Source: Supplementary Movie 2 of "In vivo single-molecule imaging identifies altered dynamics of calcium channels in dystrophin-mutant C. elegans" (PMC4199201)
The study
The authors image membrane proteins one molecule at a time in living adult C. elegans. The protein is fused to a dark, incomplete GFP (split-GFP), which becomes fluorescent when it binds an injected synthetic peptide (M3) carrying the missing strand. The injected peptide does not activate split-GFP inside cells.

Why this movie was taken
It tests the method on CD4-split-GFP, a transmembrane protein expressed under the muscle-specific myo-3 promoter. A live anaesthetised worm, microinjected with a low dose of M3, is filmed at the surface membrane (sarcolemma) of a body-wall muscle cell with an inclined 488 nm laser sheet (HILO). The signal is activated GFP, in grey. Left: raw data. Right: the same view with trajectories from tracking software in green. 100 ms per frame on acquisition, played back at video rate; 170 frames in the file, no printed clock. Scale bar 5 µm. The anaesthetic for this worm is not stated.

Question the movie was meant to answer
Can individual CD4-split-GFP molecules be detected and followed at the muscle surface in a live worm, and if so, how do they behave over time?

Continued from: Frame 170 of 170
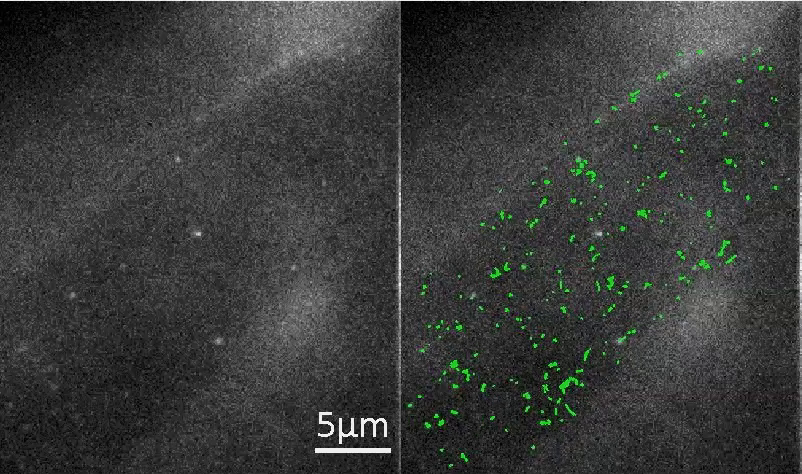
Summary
C. elegans body-wall muscle displays CD4-split-GFP on its sarcolemma. Sparse injected M3 should light only a few copies with surface-exposed tags. Over about 17 s, those copies form a changing set of separate spots. Within the first 0.7 s, spots already disappear independently. By 2.3 s, one has held within about 0.2 µm for half a second, kept nearly level brightness, and dropped to background in one exposure. Between about 2.5 and 3.2 s, many become visible close together, no more tightly than chance arrivals could produce.

Most clear copies stay put, as expected for confined or tethered molecules. One flickers at a single site for about 2.3 s, from 4.2 to 6.5 s, and another for nearly 3 s from 14.2 s to the end, although successive visitors could mimic holding. A few move: one travels about 0.8 µm in 0.3 s by 3.5 s, and others creep roughly half a micron in a second. The tissue itself does not measurably shift. Its apparent flashes and dips come from each frame's own display scale, while its glow fades slowly. The movie ends at 16.9 s with several bright copies still lit.

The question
Largely yes. Discrete CD4-split-GFP spots are detected and followed on living muscle, usually for a few tenths of a second. Of 34 bright spots that stayed put, 21 fell from near their usual brightness to background within one exposure, as single GFPs should. Some unusually bright ones, such as that at frames 62–63, dim partway first and could be small clusters. Frames 45–62, 72–94, 116–138 and 138–160 show prolonged holding or repeated visits, frames 33–44 a probable mobile copy, and frames 160–170 independent turnover. CD4 therefore appears mostly slow or confined, with some movers. Linked spots give an apparent coefficient near 0.01 µm²/s, between the immobile and freely diffusing classes of a receptor in HeLa cells, about 0.002 and 0.16 µm²/s (PMC5586345). It is biased low, because fast molecules blur or are not linked, so neither it nor the accumulated tracks give true fractions.

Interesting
First, detections fill an oblique strip roughly 13–15 µm wide, almost stopping at the bright band and at a limit along the near side of the lower patch. They may outline one muscle cell's exposed surface; moderately sure, since the light sheet could set these limits. A muscle-membrane or cell-edge marker would test this.

Second, CD4 holds, or light repeatedly returns, at certain sites, although CD4 is foreign to worms. Cortical fences or attachment structures might trap it. In endothelial cells, CD44 is immobilised for seconds in a spectrin-dependent way and also slows bystander proteins (PMC7548125). Low confidence for worm muscle, because blinking and chance revisits also fit. Imaging with dense-body and M-line markers, then disrupting cortical actin or spectrin, would test this.

Third, the number of lit copies does not fall: about 7 are detected per exposure in the first second and about 10 in the last two. In the same paper's UNC-36 movie, detections fall from about 110 to 12 over 28 s, though protein, dose and animal differ. Fresh M3 binding, dark-state recovery or lateral entry could replenish CD4; moderately confident that something does, unsure which. Varying M3 dose and laser power, and bleaching a patch then watching recovery, would help separate these sources.

